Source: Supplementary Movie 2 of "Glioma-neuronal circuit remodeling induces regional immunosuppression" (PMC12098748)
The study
The authors examine how glioblastoma cells, neurons and immune cells affect one another, using patient data and a mouse glioblastoma cell line, SB28, with or without the gene for thrombospondin-1 (TSP1), a secreted factor linked to synapse formation.

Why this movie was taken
It is one of three conditions compared (neurons alone, neurons with SB28-TSP1-WT cells, neurons with SB28-TSP1-KO cells). This is the SB28-TSP1-WT co-culture; these control cells keep TSP1. Cortical neurons from newborn mice carry the calcium sensor GCaMP7f under the synapsin-1 promoter (green, brighter when calcium rises). SB28 cells also carry GFP, so they are green too; the authors told them apart by shape, and nothing is labelled in the frames. Tumour cells were added five days after the sensor virus, and filming was 24 h later. Single panel, epifluorescence, 1 s between frames for 5 min. A 10× objective is stated; there is no scale bar or printed clock.

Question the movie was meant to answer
What spontaneous calcium activity do neurons show when cultured with TSP1-expressing glioblastoma cells, and in which cells and when?

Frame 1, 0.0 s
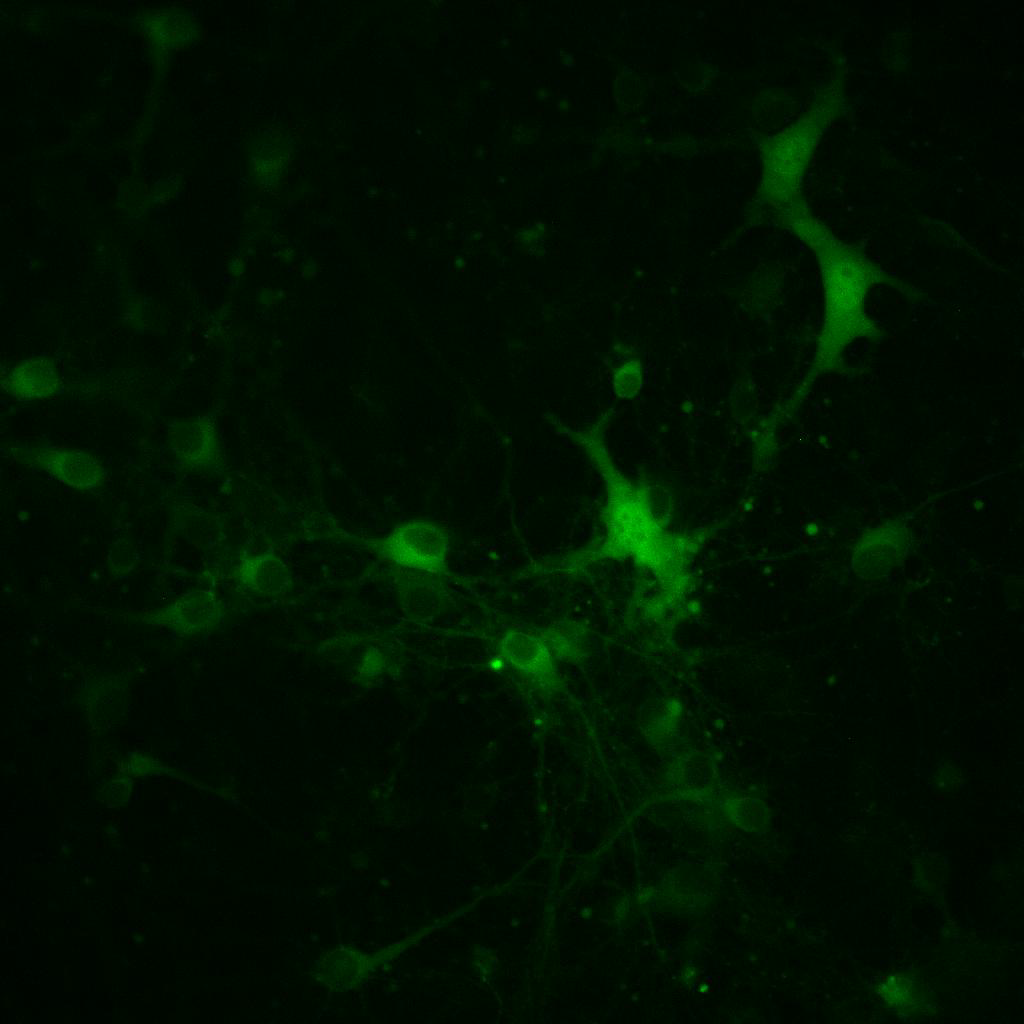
This culture is a small cortical network sharing its dish with glioblastoma cells. The neurons are probably the rounded somata with thin neurites and a dark nucleus, since GCaMP7f stays largely in the cytoplasm. The SB28 cells are probably the large, angular cells with broad processes: two joined end to end, and one lying against the central neurite mesh. Their GFP fills the cell body without an obvious nuclear gap and does not report calcium, so their brightness says nothing about activity.

When a neuron fires, voltage-gated channels admit calcium, which binds GCaMP7f and raises its fluorescence; at one frame per second, a burst of spikes merges into one transient. In other cortical cultures, recurrent excitatory synapses can recruit many neurons into synchronous bursts. Tumour-derived TSP1 could strengthen such coupling, as thrombospondins promote synapse formation through the neuronal receptor α2δ-1. The movie asks which neurons fire, and whether together; TSP1's contribution needs the other conditions.

Most somata are now dim with clear nuclear shadows, and their neurites are faint, consistent with a network between bursts. A few brighter somata, including one beside the central tumour cell's long process, may simply express more sensor; one frame cannot separate that from raised calcium.

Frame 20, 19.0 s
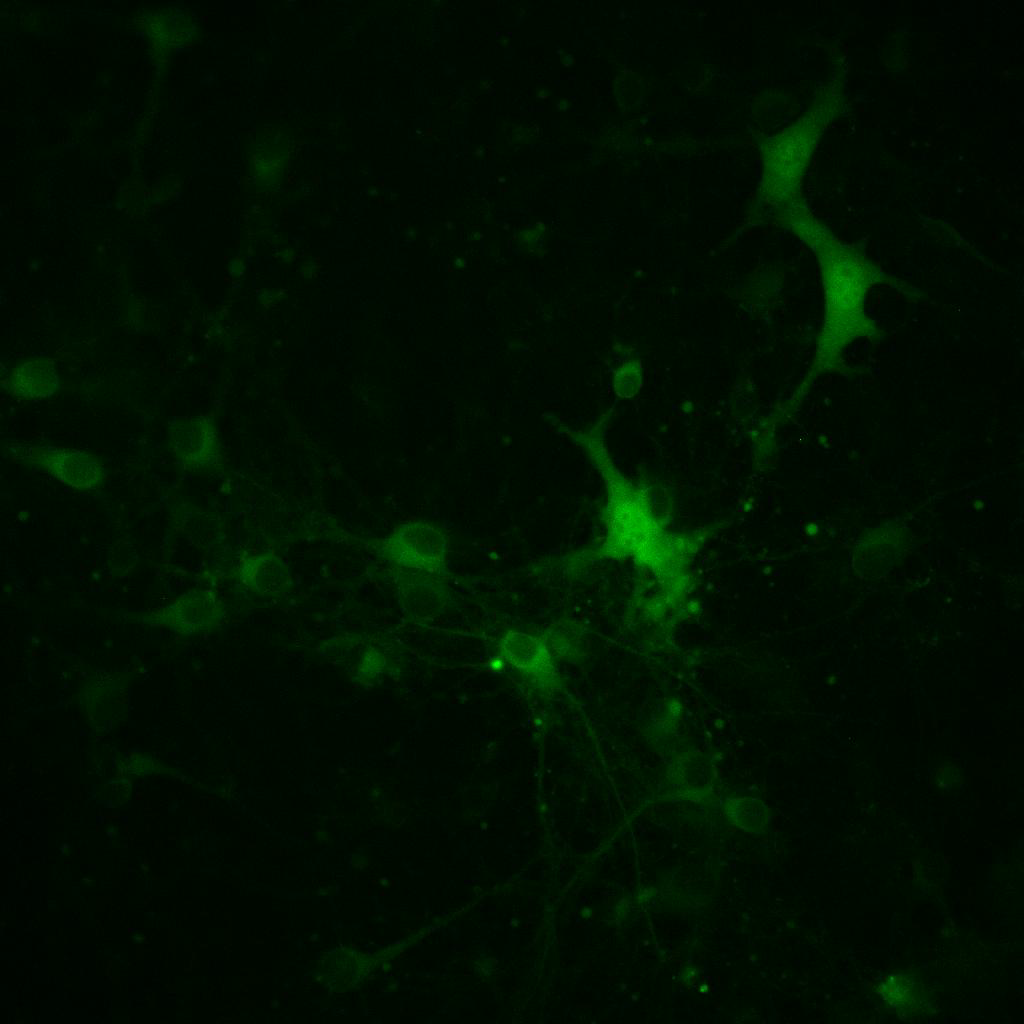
The neurons are probably clearing calcium left by activity that began before filming. Neurites in the central mesh fade over roughly the first 10 s, as do several somata, including the one beside the central tumour cell's long process and the one on that tumour cell's far side. The large soma on the tumour cell's mesh side starts about 40% above its later level and falls quickly, then slowly. This corrects the earlier reading: the network at 0 s was probably in the tail of a shared transient, and part of that first soma's brightness was raised calcium.

The tumour cells' GFP drops only about 1%, which argues against lamp drift. GCaMP7f itself releases calcium in well under a few seconds, so this slow decline probably reflects pumps and exchangers removing a large load, or firing that tapers off.

The soma in the middle of the mesh changes little, so not every neuron shares the decline. No new burst follows. One out-of-focus cell beside the tumour cell's ragged edge does something different: from about 5 s its signal nearly doubles within 3 s, stays high until about 14 s and is gone by 18 s. A calcium plateau this long could be prolonged firing by a single neuron, or a slow transient in a glial cell that also carries the sensor. A diffuse cell by the rounded soma at the culture's edge does much the same.

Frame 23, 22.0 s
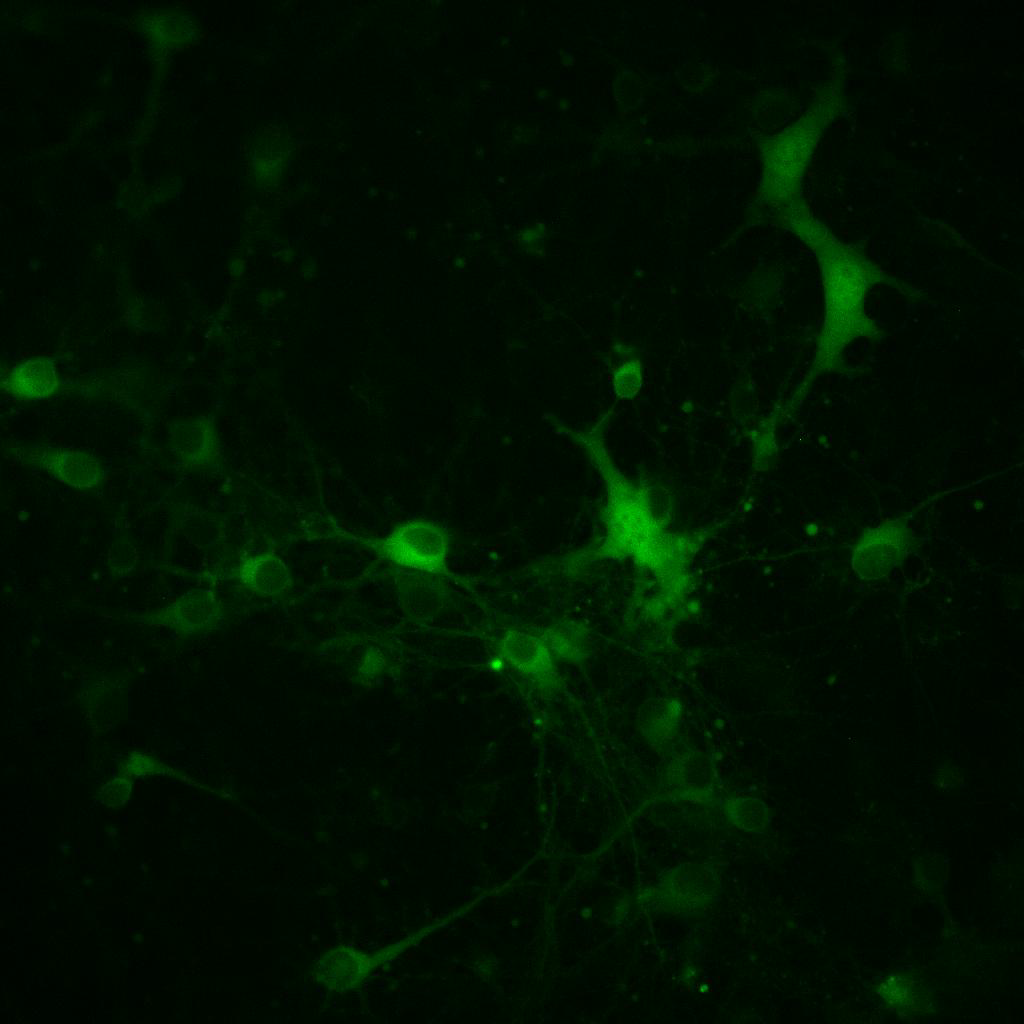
The network fires its first clear synchronous burst. Between 19 and 20 s, calcium rises together in many neurons: the large soma on the mesh side of the central tumour cell, the one across from it, the far neuron with a long dendrite-like process, and several near the opposite edge. Their fine branches light up too, some running past tumour cells. The tumour cells' GFP stays steady, ruling out a lamp flash.

Recurrent excitation probably recruits these cells within one frame, so no leader can be named and a shared outside drive remains possible. The soma in the middle of the mesh barely responds, although the soma tucked against it nearly doubles its signal. Neurons beside the joined tumour cells rise only weakly, so recruitment is partial.

The neurites lose about half of their extra signal by 21 s, while several somata remain raised at 22 s. Thin processes have more membrane per volume, so pumps and exchangers clear them sooner. The neurites' quick initial drop suggests that the slower opening fade was a late tail or prolonged firing, with bleaching still possible.

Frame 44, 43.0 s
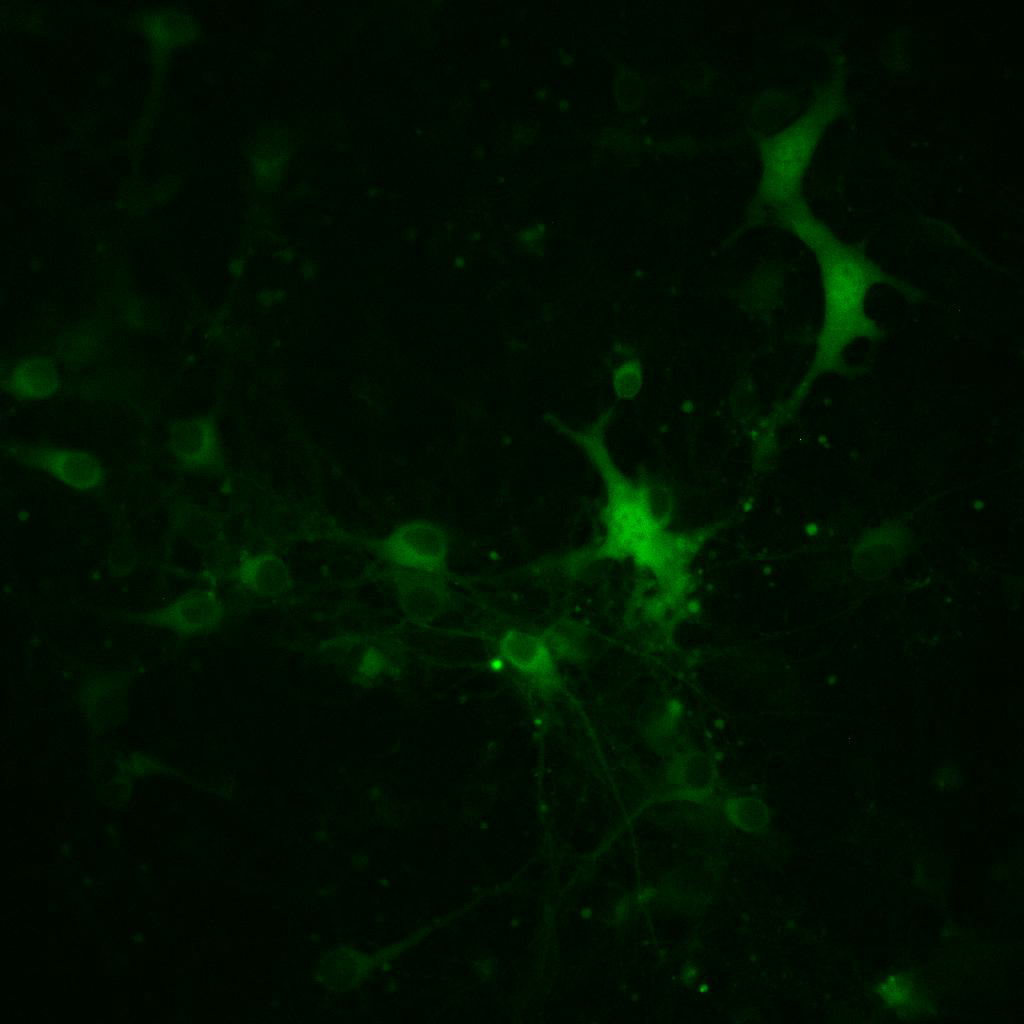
The network recovers from its burst and stays quiet. The recruited neurons export their calcium load: the soma on the far side of the central tumour cell, the far neuron with the long process and the large soma on the mesh side all keep less than a fifth of their extra signal by 26 s. The large soma stays visibly brighter for longer, into about 29-32 s, chiefly because its transient was bigger; as a fraction of its peak it clears about as fast as the soma across from it. Somatic recovery over several seconds supports reading the opening fade as the tail of an earlier burst, with less need to invoke bleaching.

No new shared rise appears. In other cortical cultures, synaptic depression and slower cellular adaptation keep networks silent for tens of seconds between bursts (PMC3795681); something similar probably acts here, though inhibition could contribute.

The out-of-focus cell beside the tumour cell's ragged edge repeats its slow plateau from about 28 to 37 s, while the burst neurons only decay. A second episode of the same form shows that it has its own slow calcium dynamics.

The soma in the middle of the mesh and a teardrop-shaped neuron at the culture's edge keep nearly constant signal, so their brightness probably reflects sensor level or steady resting calcium. The tumour cells' GFP is also unchanged.

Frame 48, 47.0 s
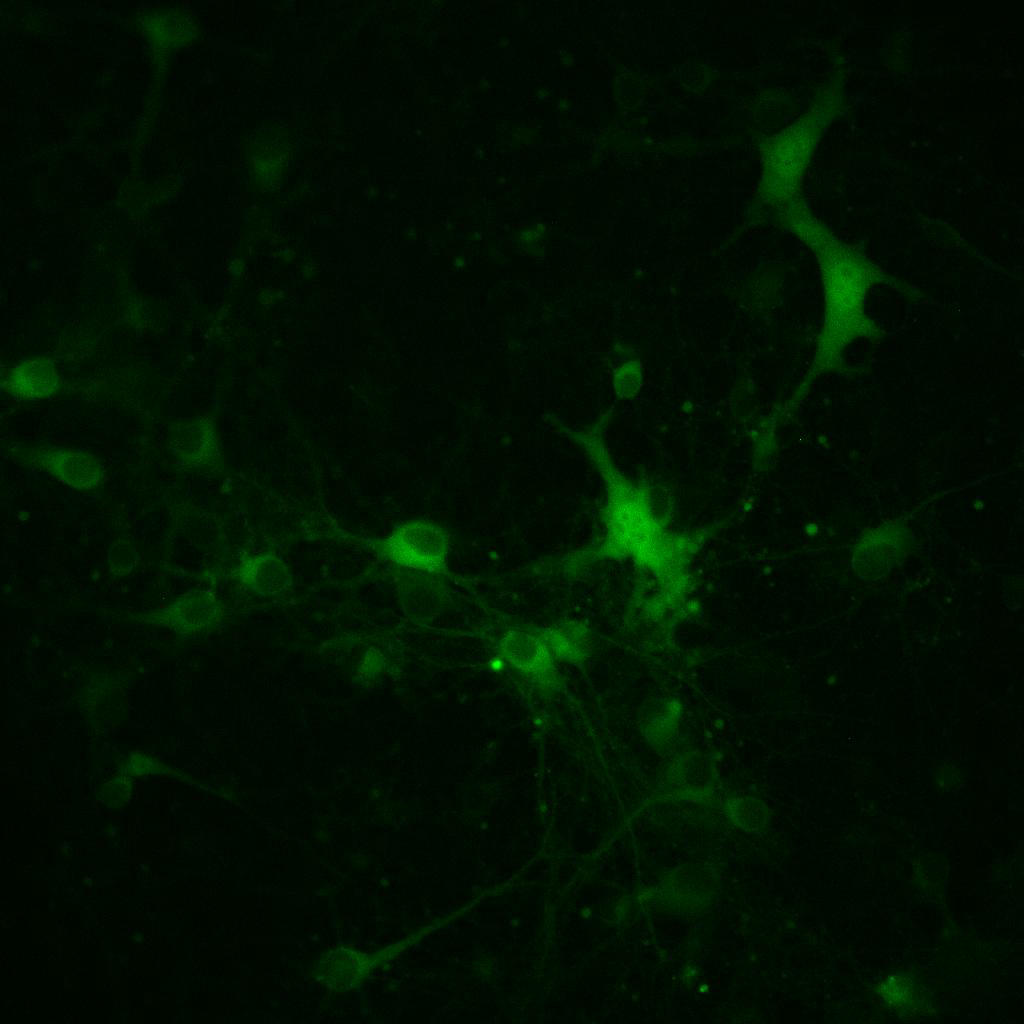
The network fires a second synchronous burst, about 24 s after the first. Between 43 and 44 s calcium rises together in largely the same set: the large soma on the mesh side of the central tumour cell, the one across from it and the far neuron with the long process. This repeat suggests a stable, recurrently connected ensemble that re-ignites once its synapses and excitability recover. Two bursts cannot establish a rhythm.

Fine neurites are brightest at 44 s and fade from 45 s. Most somata instead brighten further at 45 s, including the large soma, the far neuron, the soma tucked against the mid-mesh neuron and the rounded one at the culture's edge. Since nearly the whole ensemble does this, the 44 s frame probably caught the burst partway through, before the somata had filled; cell bodies also fill more slowly because they have less membrane per volume. It gives no evidence that particular cells join late.

The mid-mesh and teardrop-shaped neurons again barely respond, so their exclusion looks consistent; they may be weakly connected, or their sensor may report poorly. By 47 s most neurites are dim while several somata are still clearing calcium. The tumour cells' GFP stays steady.

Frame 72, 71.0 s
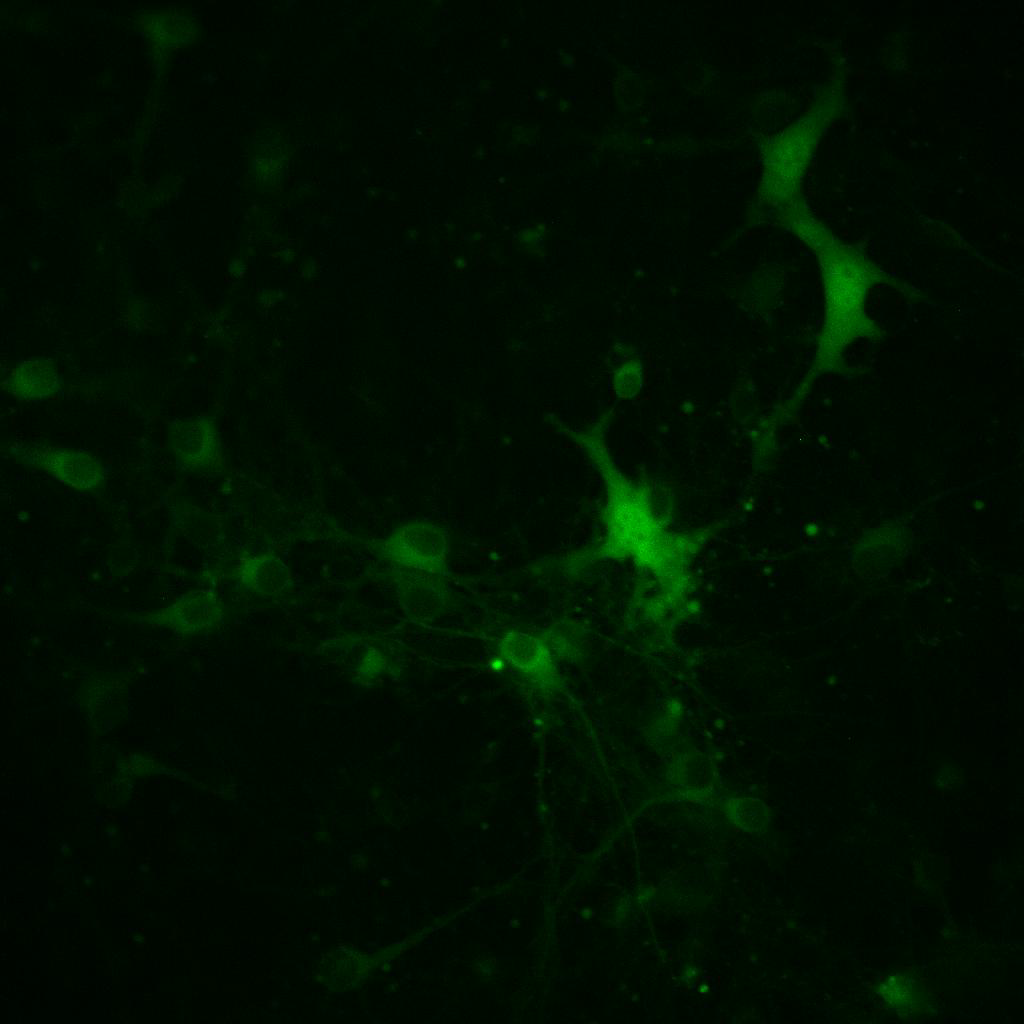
The network returns to rest and stays quiet, as its neurons pump out the calcium taken in during the second burst. Most recruited cells, including the far neuron with the long process, the soma tucked against the mid-mesh neuron and the large soma on the mesh side of the central tumour cell, lose about nine tenths of their extra signal by 51-55 s. The large soma looks raised for longest because it started from a large transient; its fractional recovery matches the others, so there is no need for a special clearance defect in that cell.

By 71 s, about 27 s have passed since the last burst began, already longer than the previous 24 s interval, so burst timing is not strictly fixed. Ignition probably depends on chance firing once synapses have recovered.

The out-of-focus cell beside the tumour cell's ragged edge has its third slow plateau, from about 53 to 62 s, and a star-shaped, out-of-focus cell beside the far neuron's long process has one at about 49-56 s. Each lasts far longer than a shared burst's peak and recruits no burst neurons. These cells may be glia or neurons with prolonged firing. The mid-mesh and teardrop-shaped neurons and the tumour cells' GFP stay nearly constant.

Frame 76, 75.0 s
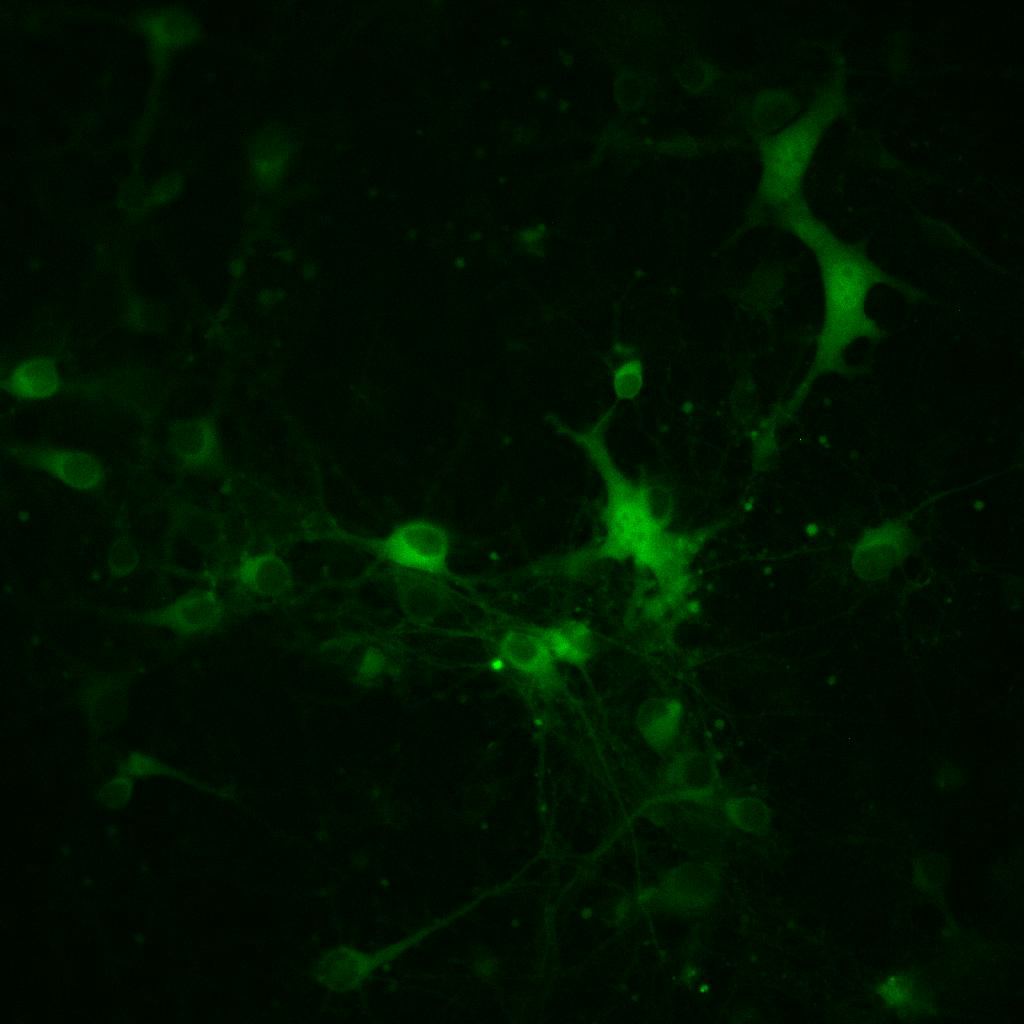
The network fires a third synchronous burst, about 28 s after the second, and recruits more cells than before. Between 71 and 72 s calcium rises together in the earlier ensemble: the large soma on the mesh side of the central tumour cell, the one across from it and the far neuron with the long process. Somata beside the joined tumour cells, which rose only weakly in the first two bursts, now reach about three times their resting signal or more. Excitation has probably spread into a group that is usually close to, but below, its firing threshold. Intervals of 24 and 28 s suggest a loosely paced cycle, probably set by recovery of synapses and excitability, with chance firing triggering each re-ignition.

The soma tucked against the mid-mesh neuron responds much more strongly than in the earlier bursts. Nearly all cells are brightest in the first burst frame, unlike in the second burst, which fits a difference in when the burst fell relative to the frame.

Fine neurites dim sharply by 73 s, while several somata, especially the large one, still hold raised calcium at 75 s. The mid-mesh and teardrop-shaped neurons again barely respond, and tumour GFP stays steady.

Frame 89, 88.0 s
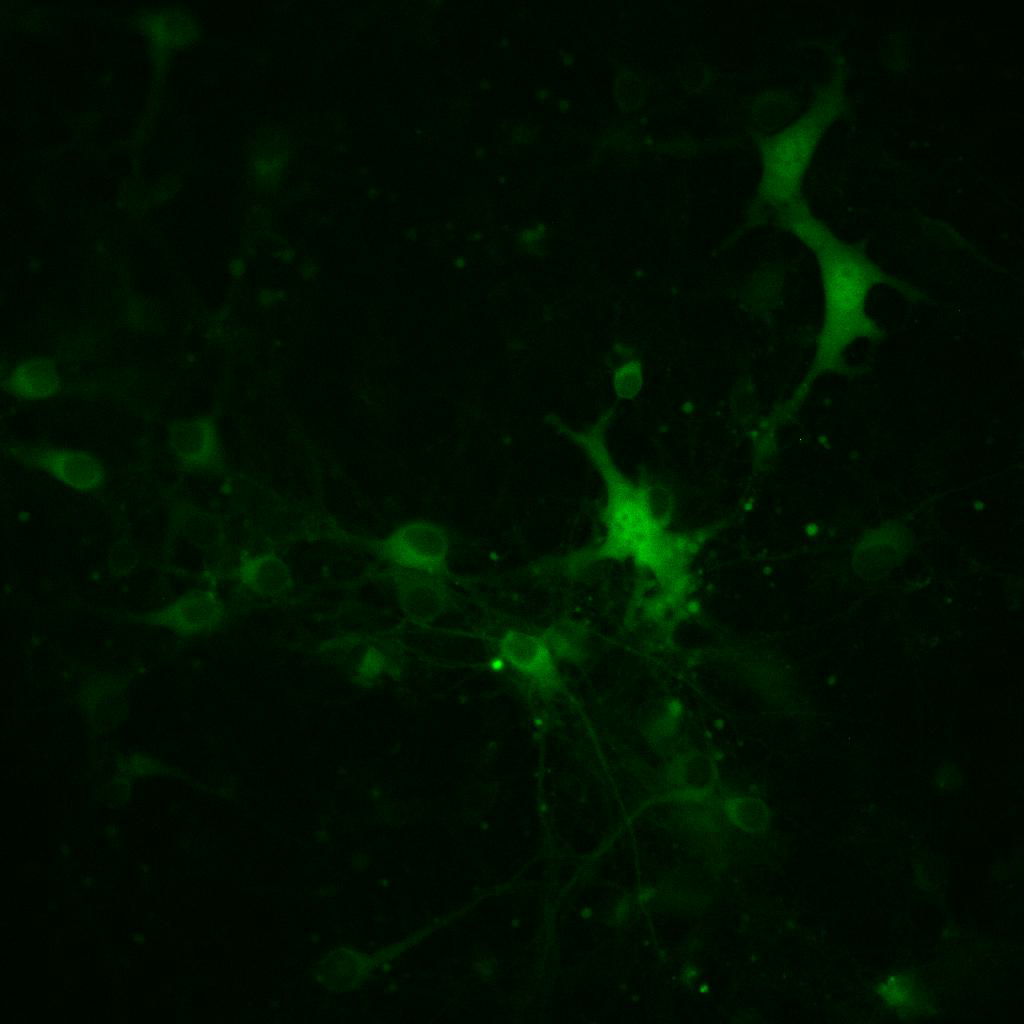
The network recovers from its third burst and stays without a shared rise, as the recruited neurons extrude or sequester their calcium load. The soma tucked against the mid-mesh neuron loses much of its extra signal by 77 s and is nearly at rest by 82 s. The large soma on the mesh side of the central tumour cell and the one across from it follow almost the same fractional course, down to about a tenth of their rise by 82 s, while the far neuron with the long process is slightly quicker. Clearance is therefore similar across the main cell bodies and probably follows common pumps and buffering.

The out-of-focus cell beside the central tumour cell's ragged edge switches on again within about 2 s at 81-83 s and is still on at 88 s, its fourth slow plateau. The star-shaped cell beside the far neuron's long process follows from about 85 s. Both act while the burst ensemble only decays, so a slow calcium process runs in parallel with the bursts. Out-of-focus glia and neurons in prolonged firing are both possible. The fixed shape and repeated time course argue against a drifting cell.

The mid-mesh and teardrop-shaped neurons and tumour GFP stay nearly constant.

